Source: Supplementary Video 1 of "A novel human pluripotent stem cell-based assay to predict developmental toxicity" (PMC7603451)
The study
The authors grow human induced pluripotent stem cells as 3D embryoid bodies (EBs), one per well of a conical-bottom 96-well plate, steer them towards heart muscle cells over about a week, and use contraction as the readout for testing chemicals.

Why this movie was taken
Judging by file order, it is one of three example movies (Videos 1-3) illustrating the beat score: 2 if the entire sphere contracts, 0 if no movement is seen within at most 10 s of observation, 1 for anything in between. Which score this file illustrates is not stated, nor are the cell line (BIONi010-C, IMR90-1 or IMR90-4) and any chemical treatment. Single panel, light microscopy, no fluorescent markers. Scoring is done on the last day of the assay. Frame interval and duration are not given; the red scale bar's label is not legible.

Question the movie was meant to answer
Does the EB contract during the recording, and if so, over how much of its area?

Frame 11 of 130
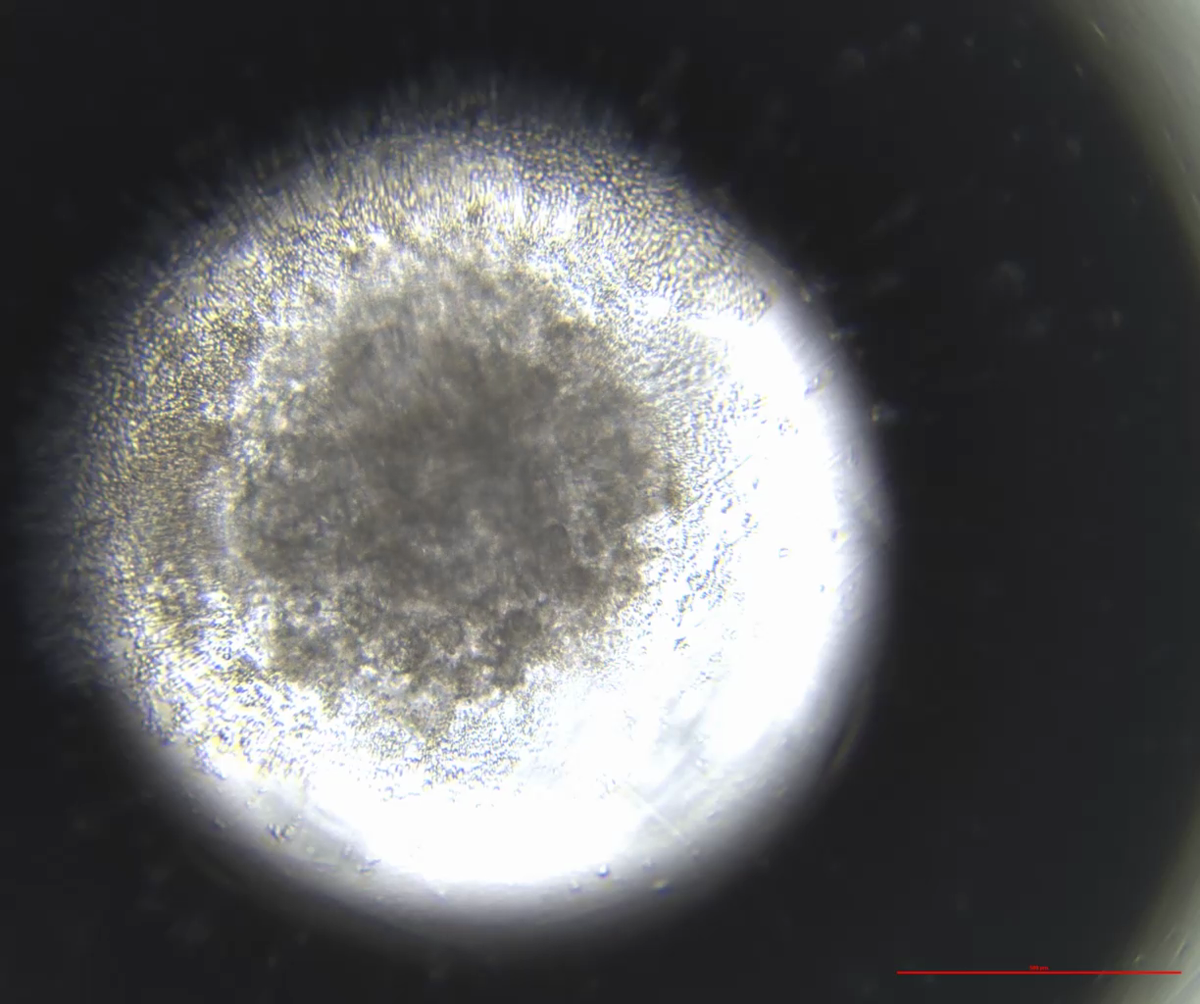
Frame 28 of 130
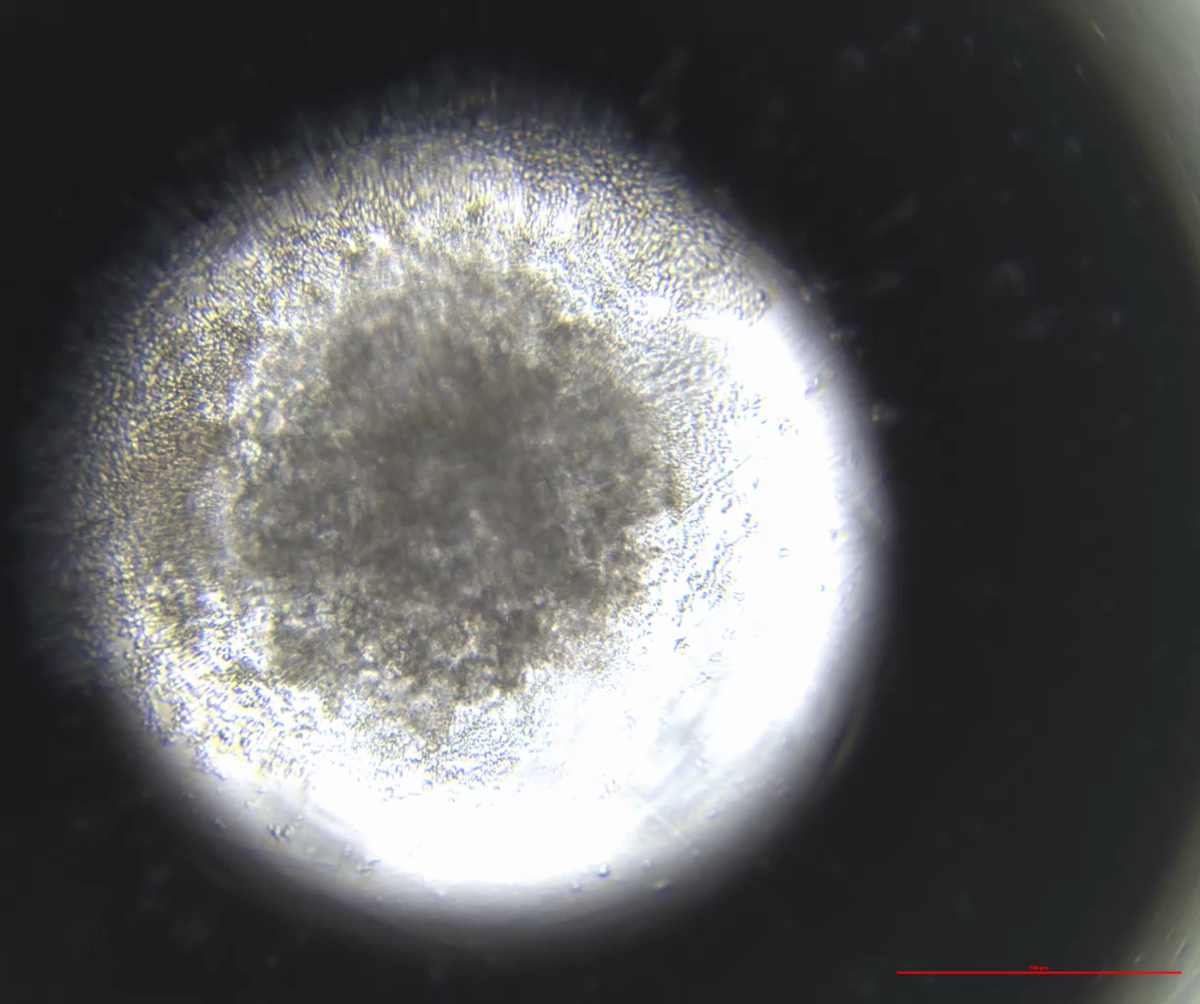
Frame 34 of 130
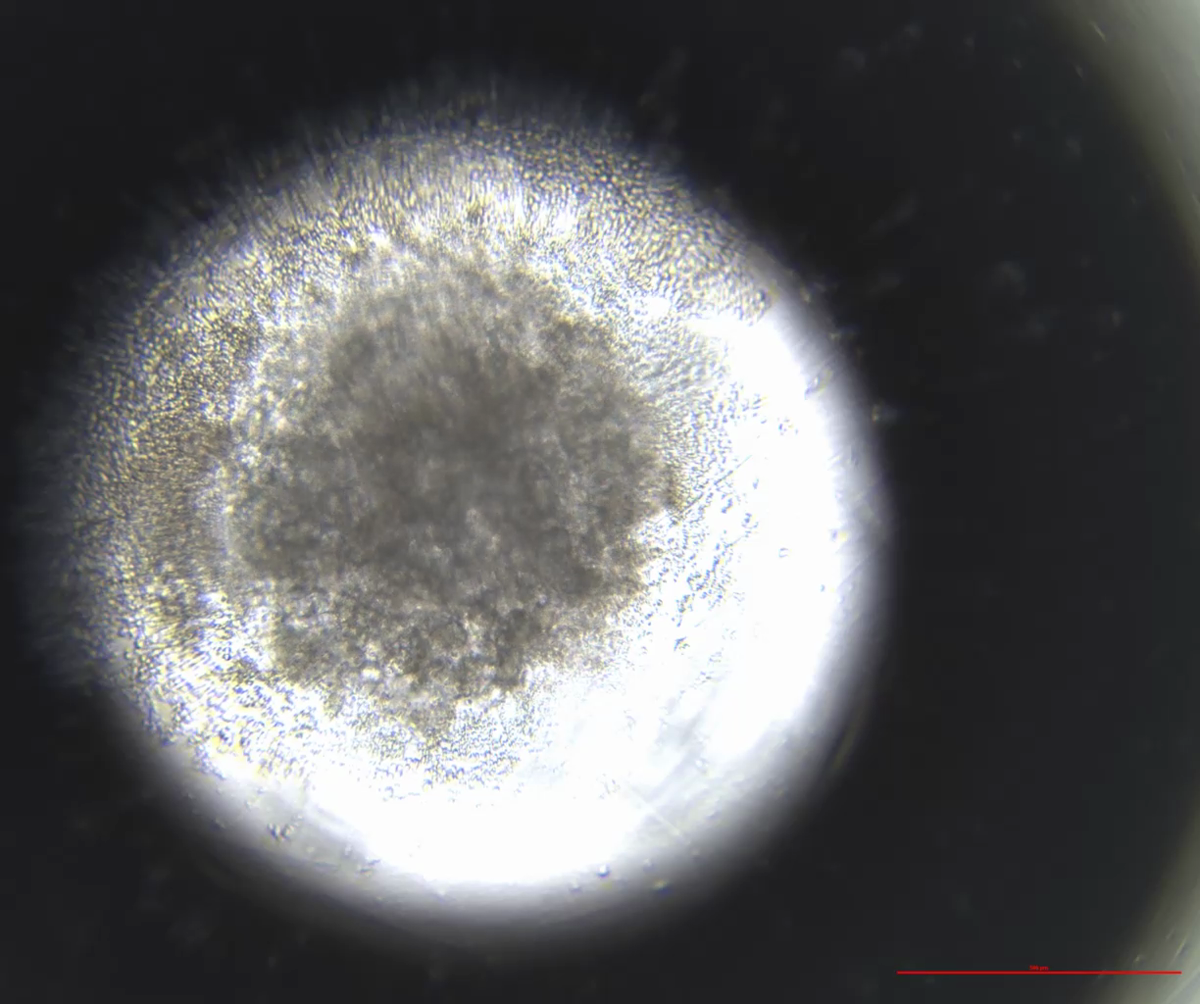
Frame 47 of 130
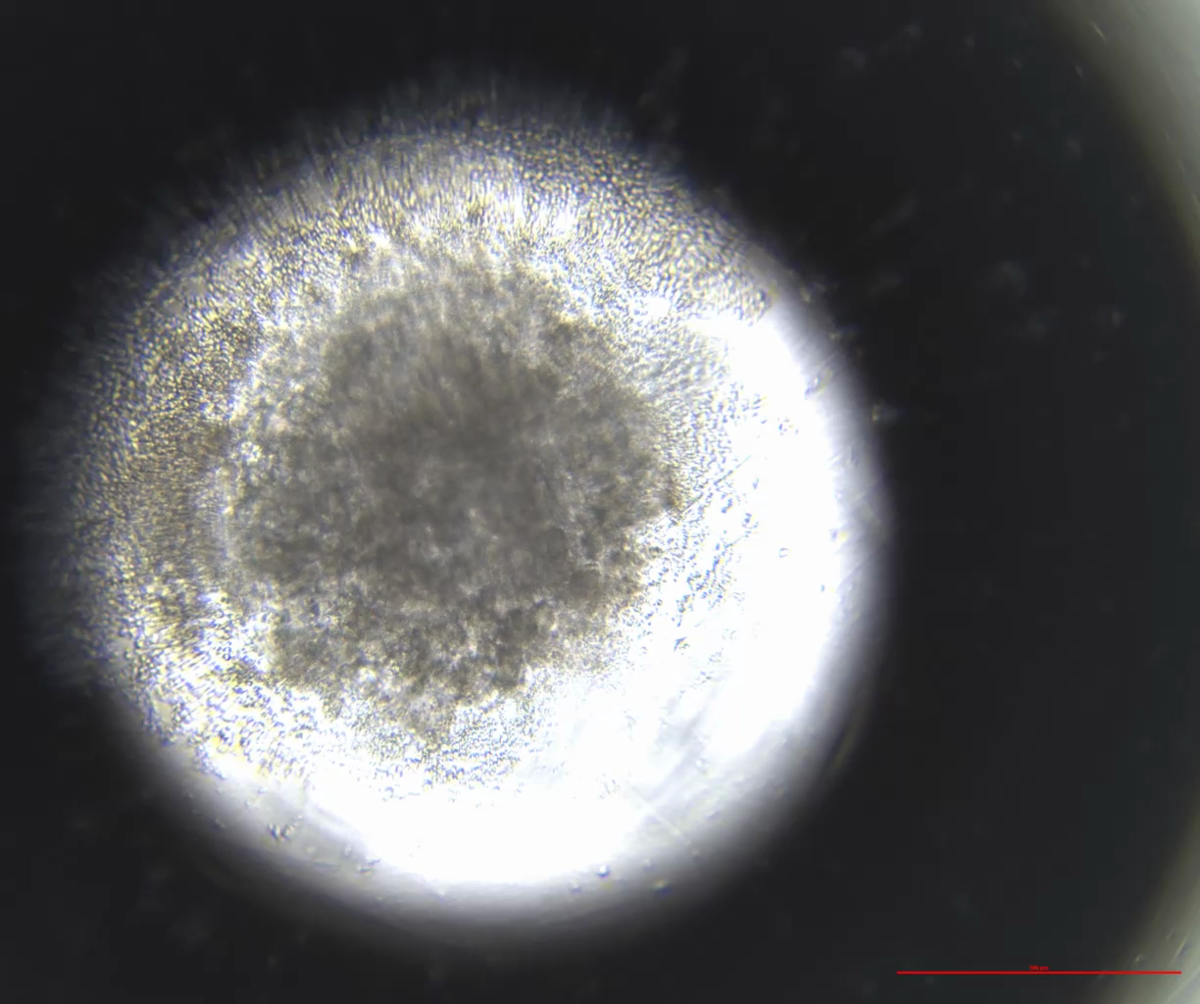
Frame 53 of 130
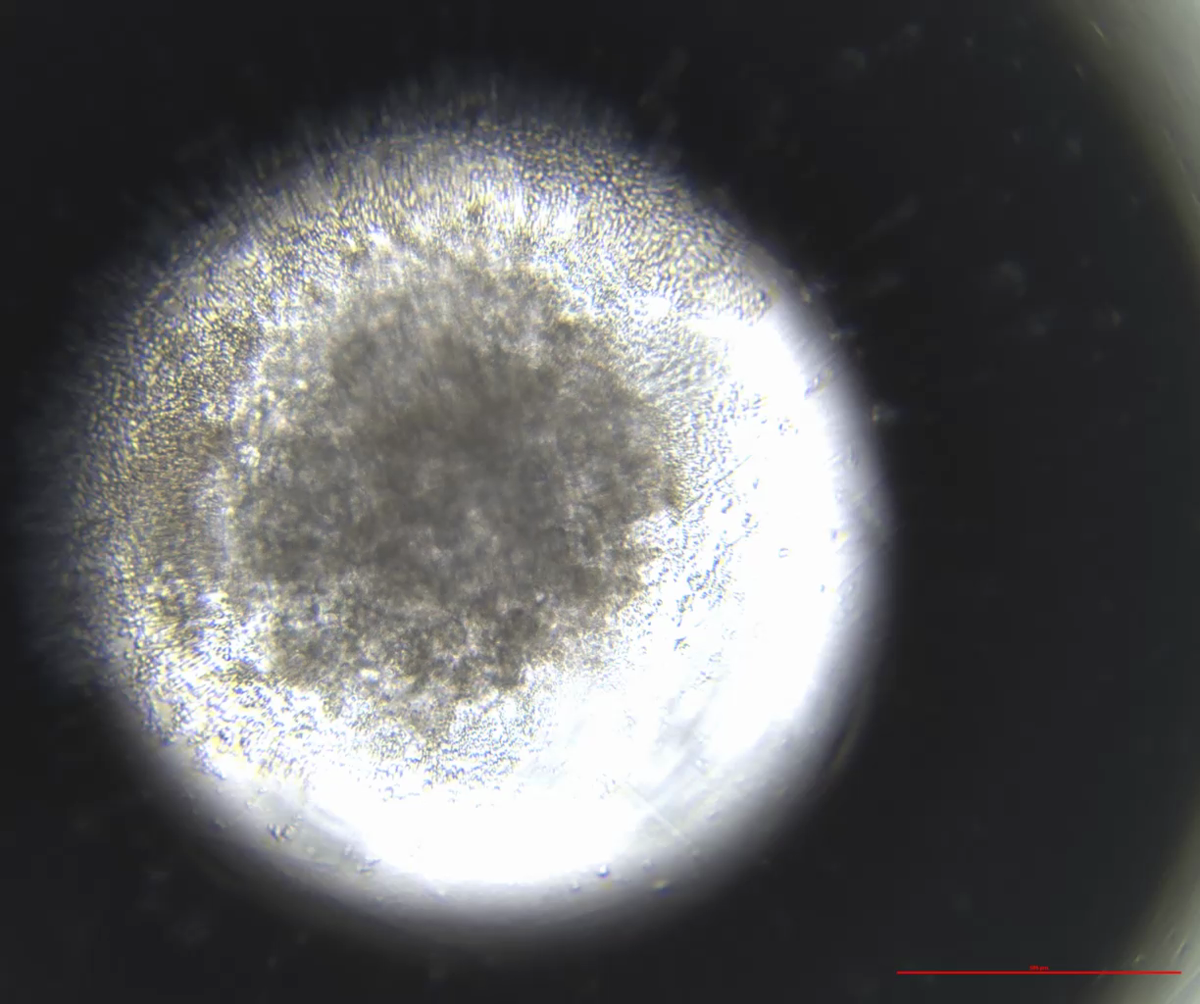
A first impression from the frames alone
A slow, roughly regular rhythm may be hidden in the apparently continuous, fibrillation-like motion. Seen, as recorded in the notes: lulls are followed by renewed right-sided or widespread activity at about frames 11, 28, 46-47, 65-67, 88-89, 110 and 128. The spacing is about 17-23 frames. Lulls precede most of these (18-27, 42-45, around 60, 83-87, right side 98-106, gentler motion after 122). Established: a pacemaker-like group drives contraction at fairly regular intervals, and mechanical relaxation can be incomplete between beats. Inference: the EB may be driven by one dominant right-sided pacemaker. Its beats would spread slowly and raggedly and overlap with local activity, so the tissue rarely looks still. This competes with the notes' reading of wandering or unrelated groups. The pattern was found after the fact. Right-flank activity also occurs off the grid (frames 31, 52, 54-57, 115), and frame 67 was a top-and-bottom event, so chance is a real possibility.

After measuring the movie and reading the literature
Possible rhythm within a quivering heart-cell ball
In one movie of one ball of human heart cells that seems to quiver without pattern, local stretching repeats about every 20 frames and motion stops once before restarting at the lower right, but a single right-sided starter was not found.

This is one embryoid body in one 130-frame movie. The electrical cause was not testable, the right-sided pacemaker test came out against the claim, and whole-EB strain showed no significant rhythm.

In other5, the likely control, beats at frames 28, 61 and 102 are separated by rest. Here tissue moves in nearly every frame and neighbouring regions disagree. The first reader suspected a slow rhythm underneath, paced from the right.

A rhythm is partly confirmed. I tracked texture and computed local area strain. In frames 1-78, about 315 of 392 overlapping positions have a dominant period of 16-24 frames (median 20.5). That band holds 45% of strain power against 18-19% in surrogates, and the result survives when any band may win (p at most 0.012). Right-flank speed repeats at 18 frames (p 0.005-0.021 over any lag on the whole record). Against this, only 2 of 5 speed traces are periodic on the whole record; left, top and whole EB are not. After the pause, no band stands out when any may win. Phase agreement over the EB is low, 0.24-0.28, and whole-EB turning points are 10-26 frames apart. Regions out of phase could cancel in the average, but that is inference. Keyframes recur every 25 frames and do not explain the band.

Of the reader's seven onsets, 4 show a clear rise in right speed and 3 are weak. The lulls are unequal: only frames 82-87 are a full stop. Motion then resumes at the lower right and reaches the upper left about six frames later. This is the clearest event.

The right or lower right moved first in 1 of 5 cycles and in 0 of 4 apart from that restart; the top was first or tied in 3 of 5. Only the restart began from rest, so order in the other four is uncertain. Filtered strain on the right does lead most rim sectors on average, but passive stretch and cycle ambiguity prevent a conclusion. Shifting sites, a usual upper leader and re-entry all remain possible.

The passages, supplement and Figs 1, 3, 4 and 5 give eye scores, expression and size, not motion over time; Fig. 2, molecular by caption, was unopened. The video files may be out of order and this EB may be the epoxiconazole example, an unproven inference.

Regional desynchrony and spontaneous re-entry are known in young stem-cell heart tissue. This is a modest new case of a known kind.

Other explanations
1. One dominant right or lower-right pacemaker (the reader's inference), about 15-20%. For: the only onset from rest begins lower right; right speed is the most periodic trace; in frames 1-78 filtered strain lags the right by 3-7 frames in 6 other rim sectors. Against: first in only 1 of 5 cycles, 0 of the 4 others, which meets the reader's own refutation rule. The lower right itself correlates poorly with the right (0.07 in 1-78) and its lag changes sign between windows (+5, -5, +10, -3); the centre leads or is in antiphase (-5). Lags are ambiguous by a cycle and by passive stretch.
2. A usual top or upper-left leader, with one exceptional restart, about 15%. For: top first or tied in 3 of 5 cycles. Against: not first in the one onset from rest; top speed is not periodic.
3. Re-entry, about 10%. For: continuous motion and an abrupt stop. Against: no clean rotation of phase around the rim. Not testable without electrical or calcium mapping.
4. Irregular uncoupled motion that looks rhythmic in a short record, about 15-20%. For: the negative whole-EB, left, top and post-pause tests. Against: strain and right-speed surrogate tests with band or lag left free.
5. Compression, repeated frames, focus or stage motion, <3%: keyframe spacing 25, static surroundings, graded restart.
Provenance (inference, about 70%, not a mechanism): this file may be the fast-beating 1.3 uM epoxiconazole example. MOESM3, 4 and 5 look like strong, weak and no beating, while MOESM2 and MOESM6 form a pair of large pale EBs of 130 and 129 frames; MOESM5, the fast video by file order, hardly moves.

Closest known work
Nearest, PMC4710702 (passages opened): regional Ca2+ synchronisation in hiPSC cardiomyocyte clusters from EBs, with EBs beating at 0.24 Hz. Same: young hiPSC heart tissue varies in regional synchrony. Differs: calcium in plated clusters. Left as new: in one intact EB, excess strain power near 20 frames beneath apparently continuous motion, plus one stop and lower-right restart.
PMC7070090 (passages opened): spontaneous re-entrant waves in hiPSC tissue rings at 2-4 Hz, with a model of cells at random phases that couple. Differs: rings and calcium imaging.
PMC5059139 (passages opened): unsynchronised Ca2+ oscillations before first beats in mouse embryos; propagating and local Ca2+ events in day-7 mouse EBs. Differs: mouse, calcium.
PMC10944425 (passages opened): same assay, beat score and luminescence; no rhythm analysis in the passages read.
Not opened, search entries only: PMC6773847 (beat-rate variability in human stem-cell cardiomyocytes), PMC4452796 (spatial and temporal instability in rat monolayers).

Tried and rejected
Tests needed but not possible: longer recording, known frame rate, calcium imaging, second recording of this EB. Phase-shuffled traces, proposed by the reader, were not used: shuffling phases keeps the autocorrelation, so AR(1-3) surrogates were used.
Failed or negative: whole-EB area strain and speed periodicity; left and top speed; post-pause segment alone; right-first onset, 1 of 5; rotor; a plane wave fits the restart map only partly (R2 0.31-0.38). Rim and centre strain are in antiphase, so no beat-by-beat contraction sign is claimed.
Frame differencing was dominated by texture and keyframe jumps and replaced by tracking. Loading the other movies first ran out of memory, redone in a check.
Positive control: frame differences find other5 beats at 28, 61, 102; tracked-speed autocorrelation gives 33, 37 and 42 frames against real intervals of 33 and 41. In other2 it gives 12, 74 and 86; the 12 plausibly is the contraction-relaxation pair within a beat, a warning that speed peaks are not beats.

